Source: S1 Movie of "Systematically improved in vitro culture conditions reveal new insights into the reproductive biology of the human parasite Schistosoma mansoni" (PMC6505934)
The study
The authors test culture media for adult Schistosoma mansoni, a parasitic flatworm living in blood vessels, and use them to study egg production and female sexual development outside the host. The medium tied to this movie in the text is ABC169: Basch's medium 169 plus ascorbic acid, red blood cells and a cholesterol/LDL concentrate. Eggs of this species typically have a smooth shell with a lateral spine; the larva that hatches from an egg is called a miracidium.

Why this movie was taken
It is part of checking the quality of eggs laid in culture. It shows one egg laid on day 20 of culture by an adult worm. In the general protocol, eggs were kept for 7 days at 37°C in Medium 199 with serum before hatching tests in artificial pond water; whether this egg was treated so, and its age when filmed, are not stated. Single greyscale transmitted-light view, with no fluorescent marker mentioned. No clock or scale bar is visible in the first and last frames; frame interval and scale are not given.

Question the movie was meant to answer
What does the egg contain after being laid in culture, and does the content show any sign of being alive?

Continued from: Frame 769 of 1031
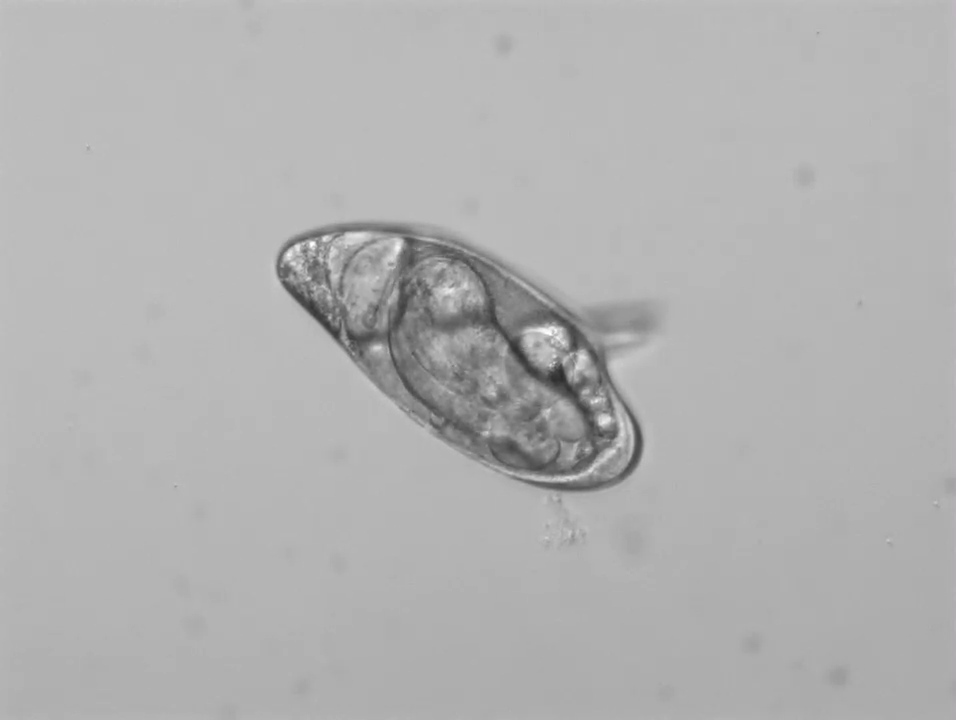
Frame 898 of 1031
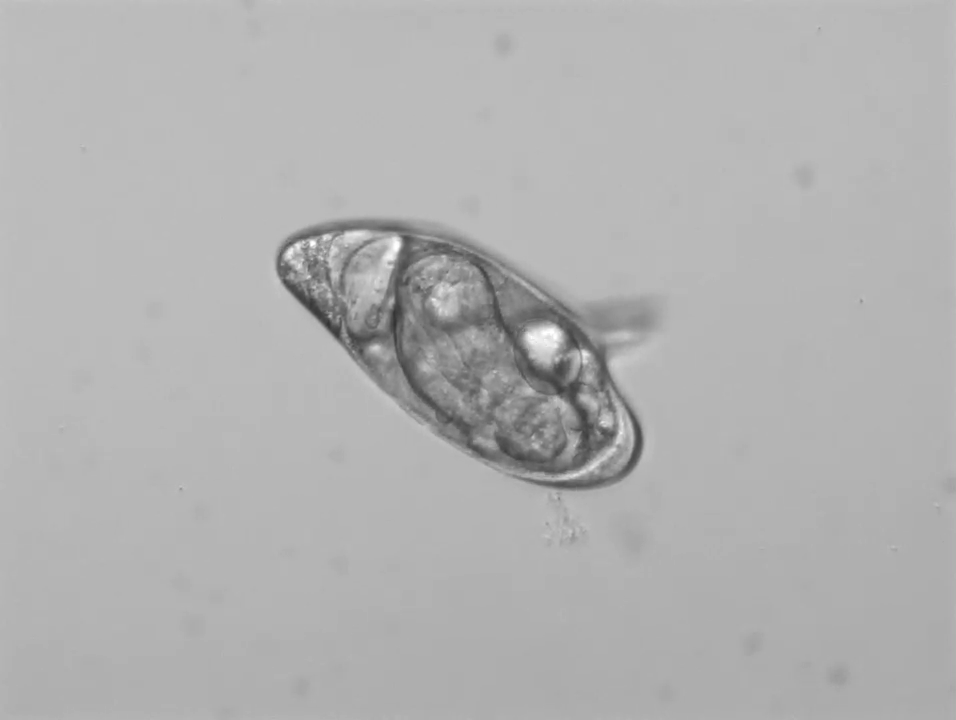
The larva still shows no contraction: its front border, the lobe behind it and the spine-side edge keep their course within the shell. That edge sharpens into a thin, continuous line, supporting an intact body surface. Fine streaks just outside it and over the front end keep flickering, still about twice as strongly as the deep tissue, so the cilia are probably beating, though less of the ciliated surface now lies in focus.

The clearest change is in the spine-side sac. Its granular cap is lost from view as a smooth, bright centre inside a larger round rim takes its place, mostly in the first half of the interval and with little change in place. Lipid-rich or fluid contents seen at a new depth could produce this, with no need for filling or fusion. My frame 769 split into cap and compartment now looks doubtful: one large vesicle, overlapped by a smaller one toward the blunt end, fits better.

In the hind region, the half-dark sac on the opposite flank gradually resolves into a rounded, granular mass. It might be a cluster of cells or yolk remnants; focus alone could reveal it. The surface motion, not these slow changes, is the sign of life.

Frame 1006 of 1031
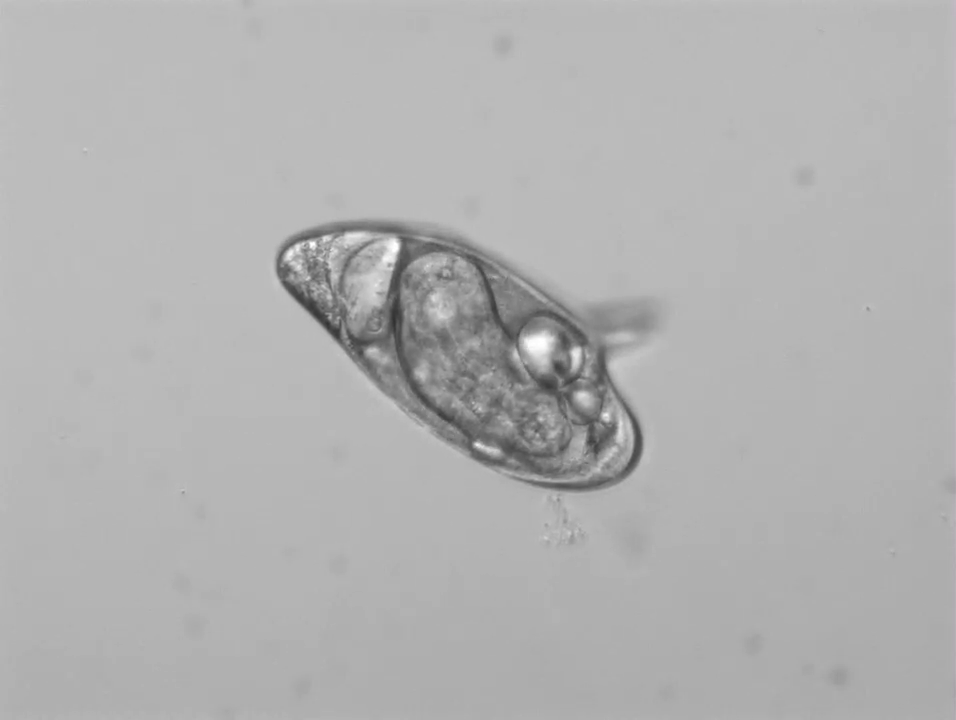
The larva still holds its posture, with no bending or shortening: its front border and spine-side edge stay in place within the shell. Fine streaks over its front end and in the fluid beside its spine-side edge go on changing about twice as strongly as its deep tissue, which fits cilia still beating.

Its interior changes most midway through the interval, when the granular hind mass loses its dark rim and a small bright cleft appears along the opposite flank. Because the mass itself stays put, refocusing is the simplest cause, although a weak local muscle pull cannot be excluded.

The large spine-side vesicle now has a full, sharply rimmed circular outline, and a smaller sphere stands clear behind it. That supports my single-vesicle reading at frame 898, but the supposed small overlap now looks more like shading within the same rim. Smooth, strongly refractile spheres like these are probably lipid-rich yolk remnants or fluid vacuoles; they lie beside the body and show no bursting or spread.

Finer granularity across the mid and hind body suggests cellular tissue. The egg holds an organised larva whose moving surface marks it as alive, although no whole-body movement shows.

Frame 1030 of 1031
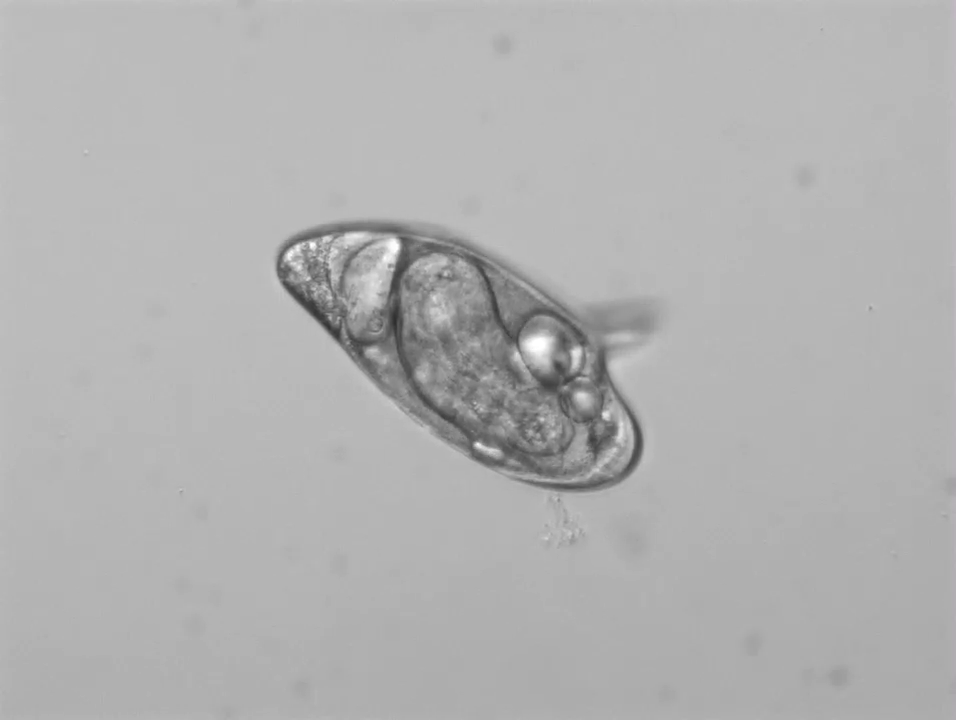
The larva ends the movie in the same posture, with its surface still active. Fine streaks over the front end and along the spine-side edge change about twice as much as its deep tissue, consistent with beating cilia. Its soft tissue also changes slowly: the pale patch behind the front border lengthens, the mid-body mottling rearranges, and a thin membrane line shows between the hind body and the small sphere. These changes are small, have no clear direction and can come from a further change of focal depth through the egg, so they do not establish muscle activity.

"Front" was only a label for the end toward the narrow tip; no head structure has been identified.

The egg therefore holds an organised, probably miracidium-stage larva beside refractile spheres, with no gross breakdown. Movement of the external cilia is one of the published signs of a viable mature S. mansoni egg (PMC3078923), so the larva is most likely alive. Its beat rate cannot be read, no flame cell is certain, and hatching was not seen.

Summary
A schistosome egg encloses an embryo and its yolk in a rigid shell, in which a mobile miracidium develops. This egg already holds an organised larva at frame 1, with fluid-filled spaces, vesicles and granular material around it. Three kinds of change overlap. The whole egg shakes passively by up to about one per cent of its length, shell, spine and outside debris together. The focal plane moves slowly through the egg: the shell edge softens, outside debris sharpens and the spine changes steadily, nearly always in one direction. Most of the apparent reshaping, from a broad larva at 61 through a lobed one at 388 and 769 to a bean shape at 1030, can be explained by these successive depths, as can the clear body's wedge, the fading refractile sac and the late spheres. Left over is a motion of the larva's own: fine streaks along its front border and flanks flicker from the first frames to the last, most strongly at about 130 to 640, in a band that follows its outline and independently of the shaking. In the fluid beside the far flank, loose granules are swept along at about 183 to 193. No hatching or abrupt contraction is seen.

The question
The egg contains an organised larva, most probably a miracidium, with vesicles and possible yolk remnants. The movie answers both parts: it is most likely alive. The best evidence is the flickering of its surface, two to three times stronger than the deep tissue through much of the movie and absent from the shell and granular tip, with stirred granules beside it; beating cilia are the likeliest cause. Published criteria count movement of flame cells or external cilia, or twitching, as signs of a viable mature S. mansoni egg (PMC3078923). Small back-and-forth shifts of mid-body tissue, under one per cent of the egg's length at about 305 to 450 and 665 to 800, may be weak muscle activity but are not separated from focus. The beat rate and any flame cell remain unresolved. Another movie of the study shows swimming miracidia from eggs laid at day 20; whether this larva could hatch or infect a snail is not shown.

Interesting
1. The larva's cilia probably beat inside the shell without its body contracting. In other work, a miracidium inside a ruptured egg was described as non-motile (PMC3040701), so this may be early activation, warming or light, or normal idling. Fairly sure of the motion, less of its trigger. Film at high frame rate and fixed focus, in isotonic medium and after dilution, with a ciliary inhibitor as control.

2. Smooth refractile spheres stand beside the larva at 1030, where a sac with loose, jiggling granules lay at about 640 to 769. They are probably parts of the same vesicles at different depths: lipid, leftover yolk or fluid vacuoles. Low confidence in their identity; fusion is only a guess. Stain with a neutral-lipid dye, take focal stacks over time, and compare eggs from ABC169, lipid-free medium and infected hosts.

3. Granular material at the narrow tip, behind a boundary, moves only with the shell while the larva's surface flickers. It may be unused yolk or envelope cells. Fairly sure it is a separate compartment, unsure what it is. Test with nuclear and membrane stains or electron microscopy, and ask whether its amount predicts hatching.

